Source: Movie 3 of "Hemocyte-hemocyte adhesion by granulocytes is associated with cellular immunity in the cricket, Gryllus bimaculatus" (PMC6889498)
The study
The authors classify the hemocytes (blood cells) of the cricket Gryllus bimaculatus by size and shape, and film them in culture to study cellular immune responses to bacteria or beads.

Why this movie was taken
Live hemocytes from adult crickets were cultured in Schneider's insect medium at 25 °C with non-fluorescent carboxylate-modified polystyrene latex beads, 1 µm in diameter, used in place of pathogens because they are easy to see by light microscopy. It is a single greyscale transmitted-light view with no fluorescent marker. The culture contains a mixture of hemocyte types, not labelled in the frames. The paper describes 12 h of stimulation, but the exact time span and frame interval of the movie are not given; no clock or scale bar is visible in the frames seen. The identification rests on the file number and caption; the beads are not labelled, and the larger dark or refractile objects are not identified.

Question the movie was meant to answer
How do the hemocytes behave over time in the presence of the beads, and what, if anything, happens between cells and beads?

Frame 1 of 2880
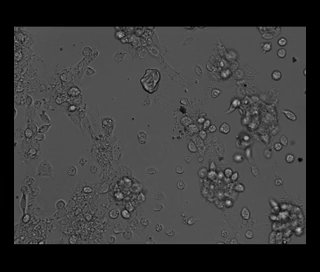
Hemocytes are the mobile arm of the cricket's innate immunity. In insects generally, they recognise foreign surfaces, adhere and spread, engulf small particles by actin-driven phagocytosis, and wall off larger loads by sticking together into nodules, often helped by sticky material released from granular cells and by melanin made through phenoloxidase. A 1 µm latex bead is small enough to be swallowed, but it carries no microbial molecules. The experiment therefore asks how the cells handle a particle they can sense only through its charged surface and whatever plasma proteins coat it.

The culture is already active at this first frame. Many hemocytes remain round and refractile, so they are probably weakly attached, while others have flattened into thin, low-contrast sheets or drawn out into spindles and tapered tails, which indicates adhesion to the substrate. Several groups have piled into compact, multilayered clumps resembling early nodules, though clotting during bleeding could also have formed them. Fine specks, roughly a tenth of a cell wide, lie scattered around the central cell group and other clusters, and some are probably beads; granules or debris from broken cells would look similar. The granular mats could be spread cells, released material or trapped beads. A single frame cannot show uptake, so the test is whether specks move toward cells and stay with them.

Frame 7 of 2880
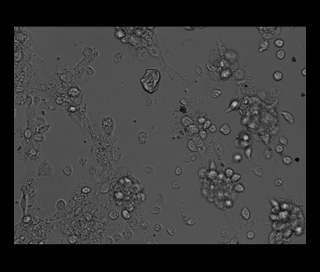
Individual hemocytes are crawling and reshaping while the large clumps hold together. Loose cells shift by only a fraction of their own width, and neighbours move in different directions, so this is more likely crawling or weak tethering than shared fluid drift. Below the large right-hand clump, one cell sharpens into a tailed form, and a nearby round cell becomes more angular. Actin-driven protrusion with adhesion at a few points would explain these shapes, though changes in focus sharpen some outlines. Beside the clump, a bright, tailed body also narrows, but it lies out of focus and may be a round cell sitting over a spindle, so its change cannot be read as one cell reshaping.

Isolated dark specks in open medium change position, whereas many around the central group stay put, probably stuck to cells, the substrate or released material. A rounded cell at the right develops a small point facing a dark body, but the gap does not clearly close. Neither bead uptake nor directed pursuit is visible yet.

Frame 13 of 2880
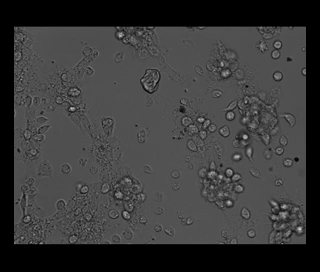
Loosely attached hemocytes are changing partners and shape at the edge of the large right-hand clump, while the clump itself holds. The bright, tailed body beside it resolves into a round hemocyte and a spindle-shaped one. The two now lie side by side, the spindle still tapering away from the clump and no longer bright, so this looks like a weakly adherent cell slipping off rather than division.

Across the clump, another spindle has broadened into a crescent. Its narrow tail stays near the clump and its curved edge faces away, as expected if actin pushes a thin sheet outward while the rear remains anchored. Farther up, a ruffled cell has become star-shaped, probably through spiky protrusions, though blebbing is possible.

The small point facing the dark body at the right has blunted without contact, which weakens any reading of pursuit. Specks around the central group remain largely in place, and no uptake is visible.

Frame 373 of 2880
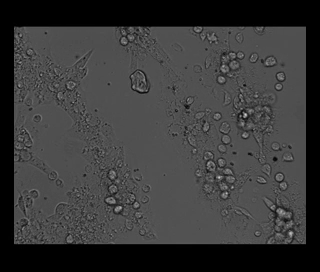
The hemocytes are now shifting from piled clumps to a spread, interconnected layer, as expected when cell-to-substrate adhesion begins to outcompete cell-to-cell cohesion. The clump below the central group flattens and loosens until separate rounded cells lie over thin, granular margins. On the left, spreading cells and granular material fill in a more continuous band. This weakens my early-nodule reading for the loosening clump, since a maturing nodule should compact.

At the lower edge of the large right-hand clump, a tapered cell throws out a long process, shortens, then lengthens again toward a small granular cell. Such cycles suggest actin-driven extension and actomyosin retraction, with contact possibly stabilising the tip. The crescent cell has left the clump, so its tail was not a lasting anchor.

A dark cluster remains beside a cell in the central group, consistent with bead adhesion. The isolated dark body passes near hemocytes without being captured, and uptake remains unresolved.

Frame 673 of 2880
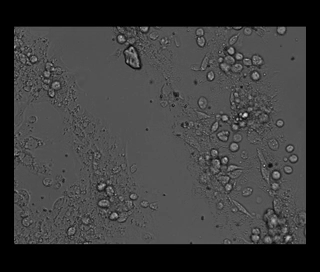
Hemocytes are now visibly pulling on their surroundings. The large refractile object rises toward the upper cell group, quickly at first and then nearly stalling, and turns as it arrives; strands joined them at the start. Cells elsewhere do not share this motion, so actomyosin contraction through attached cells or clot-like material is more likely than drift. On the left, the spread band's pointed sheet thins to a spike and retracts, and rounded cells gather there, so spreading is locally reversible.

Below the large right-hand clump, the tapered cell's contact fails: it shortens toward the clump, while the neighbouring teardrop cell stretches into a long spindle beside the dark body. The dark body, which had travelled past several cells before this, now slows and shifts by less than one cell width, as it would if it had become loosely stuck to the substrate or to thin material there; a gap from the spindle remains.

Around the central group, scattered specks are now concentrated into fewer dark clusters that shift with the thin cells. This fits beads stuck to moving membranes and swept together, possibly with uptake, but internalisation cannot be confirmed.

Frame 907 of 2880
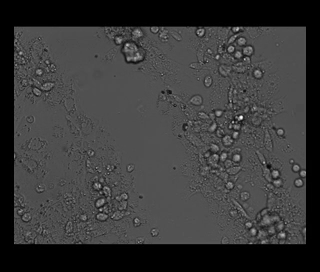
Hemocytes now make lasting contact with the dark body at the right. The body stays almost fixed while the long spindle closes the gap and bends along it, and the round cell below presses in too. This contact persists, unlike the tapered cell's failed one, which suggests adhesion. Whether either cell was attracted or simply met it while crawling is unclear, and it remains visible between them rather than engulfed.

Nearby, an oval cell first becomes angular, then draws out into a spindle, while two bright, rounded cells in the upper group flatten. Both changes fit cytoskeletal remodelling as new adhesions form. At the edge of the left spread layer, by contrast, two small rounded cells move out into open medium, so attachment is still selective.

The central group's dark cluster shifts outward with its thin cell edge and tightens, supporting beads carried by a moving membrane, though whether inside or outside is unresolved. The large refractile object stays put for a while, then turns abruptly beside the upper cells, consistent with renewed pulling or a slipping tether.

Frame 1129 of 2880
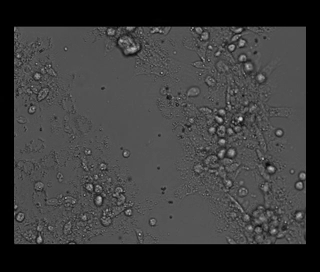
Hemocytes are giving up cell-cell piling for the substrate, and the layer they form appears to be under tension. Even the large right-hand clump loosens into individually visible cells, so it too is not maturing like a compact nodule. In the upper right, bunched round cells separate into a loose line while thin sheets push into open medium, one late and broad, probably driven by actin. The lower margin of the central sheet draws into a smooth concave arc, as expected of a contractile edge strung between adhesions.

At the dark body, one round cell moves in closer and elongates against it, while the spindle stays beside it; the second round cell leaves and flattens below. This favours selective adhesion, but overlap could mimic engulfment.

The central group's dark cluster separates again as its narrow cell edge broadens into a rounded, granular sheet, so its earlier tightening was not lasting. Dark specks and small aggregates still lie free in the medium, making capture incomplete and uptake unproven.

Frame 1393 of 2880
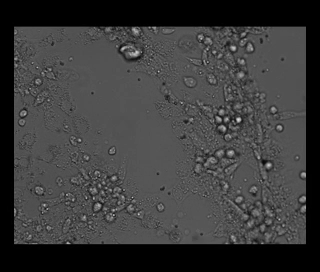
Hemocytes are reorganising into strands and local clusters, so the shift from piling to spreading is not uniform, and my last note overstated it. At the lower left, rounded cells draw together into a denser cluster while a granular sheet extends from its right side. This could be cohesion or early nodule formation, but no bead core is visible.

Beside the clear gap below the central group, spindle cells align almost end to end toward the large clump, and a cell on the opposite edge sharpens into a triangle. Tension between anchored neighbours would explain both. In the upper right, a fan-like sheet is lost while the broad sheet below it lengthens and narrows, showing that protrusions extend and retract independently.

The dark body keeps its spindle and round cell, strengthening stable adhesion, yet stays visible and unengulfed. The central group's dark specks become strung along a narrow cell edge, consistent with beads bound to remodelling membrane. Other specks remain free; uptake is still unproven.

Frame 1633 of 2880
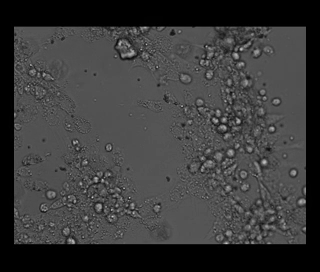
Hemocyte adhesions are turning over: some cells let go and round up while others crawl out. At the dark body, the contact breaks between about frames 1440 and 1520. The body moves more than a cell width up the clump's margin while the round cell and spindle stay behind, so they were probably not what held it. My "stable adhesion" reading was therefore too strong; the contact was prolonged but reversible, and the body was not engulfed.

The large right-hand sheet is also thickening. From about frame 1431, an out-of-focus mass of hemocytes comes into view at its upper end and stays there, so part of the renewed crowding is cells arriving from outside the field rather than spread cells rounding in place. Nearby, a pointed cell progressively retracts its tip and rounds against its neighbour, and another cell becomes spherical at the central sheet's upper edge, consistent with released adhesions and cortical contraction. Below the central group, rounded cells and granular material occupy the clear gap, so it was not a lasting tensioned opening.

A thin granular cell extends from the central sheet into open medium, late in the interval, probably by actin-driven protrusion. The dark cluster remains behind it, so those specks are bound elsewhere. Free aggregates persist, and uptake is still unproven.

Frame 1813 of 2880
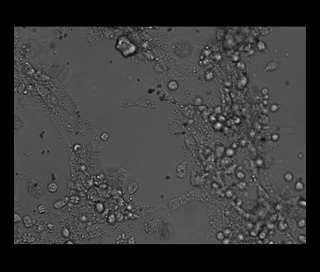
Hemocytes are linking into a network of multicellular strands, with cell-free spaces opening between them. From about frame 1723, a thin granular bridge joins the lower-left cluster to the large right-hand sheet, then persists and straightens. Meanwhile, the upper-left band connects to that cluster along a smooth, concave edge as most of the spread cells beside it clear away. Actin-driven extension followed by actomyosin tension between adhesions would explain both, though stretched clot material could contribute.

Near the central group's dark cluster, a round cell loses its thin, drawn-out process by about frame 1721. A dark aggregate then drifts in from the upper group's side and touches the cell for only about ten frames, around 1751 to 1756, as the cell's outline turns angular. By frame 1766 a gap has reopened and the cell is round again; the aggregate moves on and settles by a smaller speck beside the existing cluster. Touching a hemocyte is therefore not enough for capture here, and the specks seem to collect with each other as readily as with cells. The thin granular cell draws out farther and separates from that cluster, favouring migration over simple extension.

A different round cell approaches the dark body, which remains unengulfed.

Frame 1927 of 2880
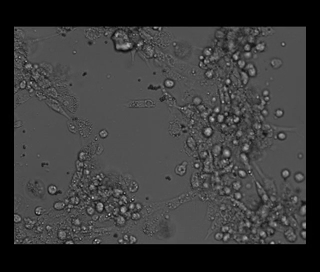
Hemocyte strands are remodelling under probable tension, and one link fails. The upper-left band's smooth edge to the lower-left cluster thins, then is lost between about frames 1889 and 1908. Afterwards, the cluster's upper arm draws into a narrow column of rounded cells, while a spindle tapers from the band toward the remaining granular cells. Loss of adhesion under actomyosin tension would explain this, so the network link was only temporary. The lower bridge to the large right-hand sheet persists.

Within that sheet, two spindle cells stay joined end to end by a fine process; the upper one becomes better defined and elongated, consistent with traction between anchored neighbours. The isolated granular cell shortens mainly at its tail, as expected from rear retraction.

Dark aggregates shift beside the central round cell without clearly entering it. The aggregate near the lower-left round cell now lies on its other side, so its association is loose. The new round cell backs away from the dark body. Uptake remains unproven.

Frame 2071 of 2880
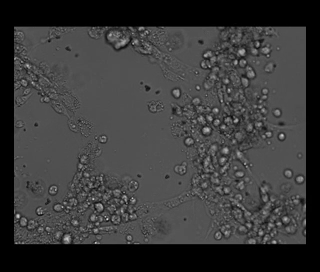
Hemocytes around the central sheet are mostly withdrawing protrusions, and one withdrawal carries its dark cargo with it. The narrow cell edge holding the dark cluster shortens early, then more slowly, and the cluster travels back with it by more than a cell width to the sheet's margin. Retraction of bead-laden membrane by actomyosin is likely, though this could be surface transport without internalisation.

The isolated granular cell reverses course, first nearly meeting the cluster, then compacting into a lobed form as the cluster draws away, so its earlier departure was not sustained migration. The free dark aggregates that lay against the thin edge come away from it around frame 1961 and are not drawn in, so beads lying side by side near a cell are not all bound to it.

At the outer margin of the large right-hand sheet, a cell rounds up against the dark body by about frame 2041, a new contact that is again without engulfment. At the central sheet's edge an oval cell rounds up late, and the lower of the two joined spindles shortens, consistent with weakened adhesion. Remodelling remains local: the upper group's sheet becomes a more distinct, tapered extension, and the bridge to the lower-left cluster persists. Uptake is still unproven.

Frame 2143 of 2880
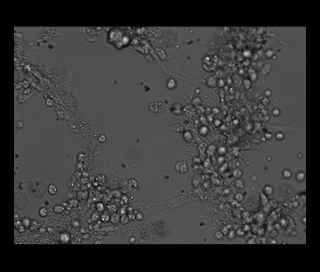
Hemocytes now give the strongest hint yet of bead uptake. At the central sheet's margin, the dark cluster drawn back earlier goes from an irregular patch to dark material within the outline of a rounded cell, clear by about frame 2119 and persisting. Engulfment followed by cortical rounding would explain this, but so would beads stuck to the surface of a cell that has let go. A transmitted-light view cannot separate inside from outside.

The network is rewired at the same time. The upper group's tapered sheet narrows early into a forked strand, and a fine thread then runs from its tip to the upper right-hand cells, consistent with protrusion followed by contractile thinning. By contrast, the two joined spindles lose their fine link around frame 2107, leaving a shortened lower cell. Nearby in the upper right, several rounded cells draw together within a nearly common outline, suggesting local cohesion rather than proven fusion. The lower bridge persists, and free aggregates remain uncaptured.

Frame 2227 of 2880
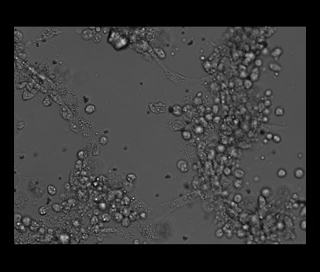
A hemocyte and a bead-like aggregate now travel together across open medium. The round cell beneath the upper group's strand moves several cell widths toward the left band. The aggregate beside its path barely moves until the cell reaches it, around frame 2171; from then on the two advance at the same pace, about one cell width every ten frames, with the aggregate in front. Contact therefore seems to set it moving, but a gap of about half a cell width opens between them midway, so the cell is not simply pushing it. A thin process too faint to see or a local current could carry both; a nearby speck that stays put may be stuck to the substrate, so it does not rule out flow. The aggregate stays outside the cell, so this is not uptake.

At the central sheet's margin, the dark material now lies against the rounded cell's outer edge rather than within its outline. That weakens my earlier uptake hint and favours surface attachment.

The lower bridge thins and, late in the interval, its visible contact with the lower-left cluster is lost, leaving a tapered extension from the large sheet. Failed adhesion under actomyosin tension is likely, so this link too was temporary.

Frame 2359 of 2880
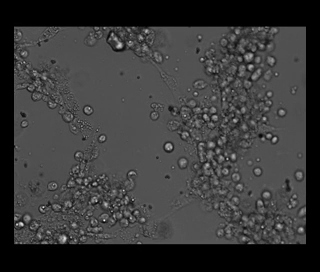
Hemocytes are still exchanging links between cell groups. From about frame 2271, a cell at the large right-hand sheet's margin draws out along the fine thread from the upper group, becomes a sharp spindle, then loses its point and shortens to an oval. By the end, the upper strand tapers toward the central sheet instead. Protrusion, failed adhesion and contractile recoil probably explain this rewiring. The lower extension also thins further.

The aggregate that travelled with the round cell parts from it. The cell stops beside the left band at about frame 2231; the aggregate rests against it briefly, then crosses the band by about frame 2261 and drifts on alone. Any link between them was weak, and drift or a transient tether is more likely than transport by the cell.

The rounded cell beside the central dark cluster collapses abruptly, between about frames 2226 and 2231, into a small, irregular granular remnant, while the dark material keeps its place. That is too sudden for gradual rounding: rupture, or a rounded cell detaching from a smaller one beneath it, is likelier. The persistence of the dark material favours beads held at the surface or on released matrix. Nearby, the lobed granular cell resolves into a round cell and a granular body, probably separating overlapped cells, although division is not excluded. Uptake remains unproven.

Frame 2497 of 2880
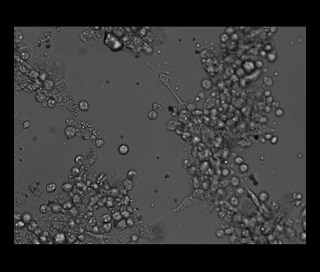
Hemocytes are still swapping adhesions, and the large right-hand sheet gains from it. The upper group's strand sharpens as it anchors on the central sheet; between about frames 2474 and 2497 its upper end is lost, leaving its granular cell on the sheet with a trailing thread. Contractile tension probably broke the weaker attachment. On the left, the band separates from the granular cells leading to the lower-left cluster.

At the sheet's lower right, a dark aggregate turns and moves quickly inward from about frame 2382, then slows at the margin. Two round cells also move inward, so drift or a shared tether is as likely as capture. Beside it, an oval cell draws out into a long spindle by frame 2474, consistent with traction, but no engulfment is visible.

A bright round cell crosses the open medium, slowing gradually while nearby specks hardly move. Without a visible protrusion, crawling cannot be distinguished from rolling of a weakly attached cell. The central dark cluster stays put; uptake remains unproven.

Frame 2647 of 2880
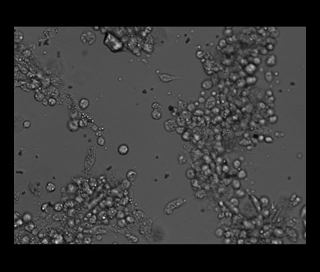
Hemocytes are now letting go of the large sheet and crawling or recoiling as single cells. The upper granular cell's strand to the central sheet thins from about frame 2516 and is lost by about frame 2551, leaving a small spike behind. A fine process toward the upper right-hand cells is already faintly visible by about frame 2531, before the last of the old thread has gone, and the cell then compacts around it. Failing adhesion under actomyosin tension and fresh actin protrusion therefore overlap, as in a cell changing direction.

The lower extension lengthens at first, then thickens and blunts, and between about frames 2622 and 2647 separates as a free, curved granular cell. My earlier reading of an extension of the sheet needs correcting: at least this part was an individual cell. On the left, granular material again reaches the intermediate cells, so that broken link partly re-forms.

The dumbbell-shaped aggregate at the lower right crosses the sheet's margin, passing over the drawn-out spindle's tip around frames 2521 to 2541, and comes to rest among rounded cells inside the sheet. Its shape can be followed throughout, so this is capture by the cell layer, whether it is held between cells or on top of them; it stays visible whole, and engulfment is not shown. The central dark cluster stays at the sheet's edge, and the bright round cell has stopped.

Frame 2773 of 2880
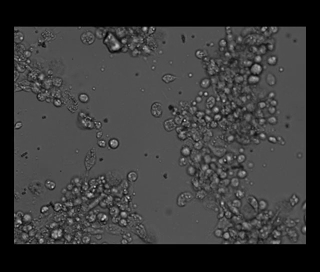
Hemocytes within the large right-hand sheet now separate into upper and lower groups, with thin, spread cells left spanning the gap. Rounded cells leave this middle zone from about frame 2710, exposing smooth, stretched material. Tension across a weakly cohesive layer could thin it this way, though crawling apart would look similar.

The curved granular cell lingers until about frame 2710, then shortens into a bean shape and moves back toward the sheet's margin, so its release was not a lasting departure. The upper granular cell keeps its place while its thin process retracts. Along the broken left link, a round cell and neighbouring granules compact into one angular clump by frame 2731.

Beside the central dark cluster, the two round bodies come together within one oval outline by frame 2773. This weakens division as an explanation for their earlier separation and favours overlap or a single lobed cell; fusion is not shown. The dark cluster remains at the margin, so bead uptake is still unproven.

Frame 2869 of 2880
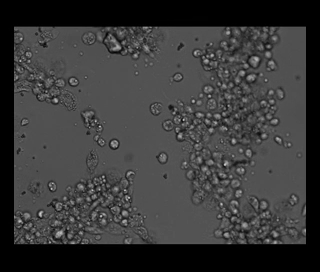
A hemocyte leaves the large sheet and ends up holding a dark speck at its surface. The round cell at the lower group's left margin crosses open medium quickly until about frame 2805, then stops where a nearly stationary speck had been lying, and a small dark point persists on its far edge. Adhesion to a bead aggregate would explain this, but a chance meeting is as likely as attraction, and the point is not engulfed.

Other attachments keep turning over. The bean-shaped cell merges back into the sheet's margin. The upper granular cell drifts toward the sheet from about frame 2821 and loses its pointed form, while the oval cell by the central dark cluster also rounds up, both consistent with released adhesions and cortical tension. On the left, a round cell moves up against the band. The sheet's middle zone stays thin, with loose granules exposed.

Near its end, the movie shows bead-like material handled unevenly: the central dark cluster, the dark body and the dumbbell-shaped aggregate are still held by the sheets, while other contacts have failed and many specks lie free. That supports partial capture at cell surfaces or between cells amid constant remodelling, not proven phagocytosis.

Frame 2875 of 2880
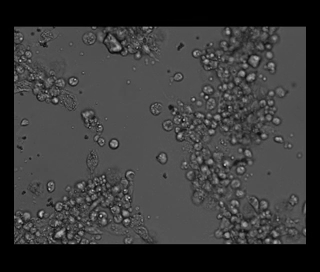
Hemocytes at the large sheet's outer margin keep rounding and reshaping over these last few frames, while the main cell groups hold together. One oval cell becomes rounder and shows a small dark point on its outward edge. A cell lower on the same margin also changes from oval to nearly round. Weakened adhesion with cortical actomyosin tension would explain both, though weakly held cells that turn would look similar. The point could be a bound bead or a short process.

The cell that stopped at the speck draws from round toward a blunt teardrop, yet keeps its dark point at the same edge, which modestly supports adhesion over simple overlap. By contrast, the aggregate touching the angular clump on the left now lies clear of it, so that contact was loose. The central dark cluster has not moved. Bead contact therefore remains selective and often reversible, and uptake is still unproven at the end.

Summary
Insect hemocytes defend by adhering, spreading, engulfing small particles and clustering around larger loads. Here actin-driven protrusion, substrate and cell-cell adhesion, and probably actomyosin tension compete. At frame 1, rounded cells, spindles, thin sheets and multilayered clumps coexist. Between frames 13 and 907, clumps loosen and cells spread into granular layers, while the large refractile object moves to the upper group, arriving by frame 673. Crowding returns well before the end: the count of compact, rounded bodies is flat to about frame 900 (roughly 170), passes 200 by 1131, reaches about 240 by 1631 and then rises slowly to about 270. Part of this is a mass of cells entering at the top from about 1431. Meanwhile cells draw into strands; a bridge forms near 1723, the upper-left link fails between 1889 and 1908, the bridge loses its visible contact by 2227, and the right-hand sheet splits after about 2710. Overall, the population spreads, then regroups, with constant local turnover.

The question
The movie answers partly. Hemocytes clearly adhere, spread, crawl, pull into strands and later crowd together. Contact with probable beads is uneven. Some lasts: a dark cluster beside the central cells at frame 1 moves with their edges, retracts with one by 2071 and is still there at 2875. A dumbbell-shaped aggregate crosses the right-hand sheet's margin at about 2521 to 2541 and stays among its cells. The dark body is touched by a spindle and a round cell from before 907 until about 1450, then shifts away from both but stays lodged in the sheet's margin, with another round cell against it from about 2041. Other contacts fail: one aggregate touches a round cell for about ten frames near 1751, and another travels with a cell from 2171 and leaves it after 2241. Uptake is not shown: dark material within a rounded cell's outline at 2119–2143 lies at its edge by 2227, and stays when that cell collapses at about 2231. Directed pursuit is not shown either. Without a known bead-free control, the spreading and clustering cannot be attributed to beads; in another movie of the paper, whose treatment is not stated here, flattened hemocytes also gather into clusters by about frames 900 to 1400.

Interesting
First, hemocytes spread, then crowd again from about frames 900–1100. If the 2880 frames cover the 12 h described, each is 15 s and crowding starts at about 4 h. In other insects, plasmatocytes join nodules about 2–6 h after microbes enter (PMC10321396), so delayed nodule-like cohesion is possible; cell arrival, detachment or declining health are alternatives. Bead-free cultures, viability dyes and melanin or phenoloxidase assays would help separate these.

Second, the large refractile object moves to the upper group by 673, turns, and remains there to the end with its outer face uncovered. In another movie of the paper, cells coat a large sphere densely. Cells or clot strands probably pulled and held the object, but encapsulation is not supported. Myosin inhibition, clot labelling and inert particles of the same size would test this.

Third, free dark aggregates are present from frame 1. Large ones roughly double, from about four to eight per frame, while the total of free dark specks falls from about 50 to 25. If they are beads, secreted proteins may clump them: silkworm granulocytes release sticky hemocytin fibres that bind bacteria and cells (PMC4015701). Removal by cells or shed debris could contribute, and confidence is low. Fluorescent beads in cell-free conditioned medium would test clumping, and quenching external fluorescence would measure uptake.

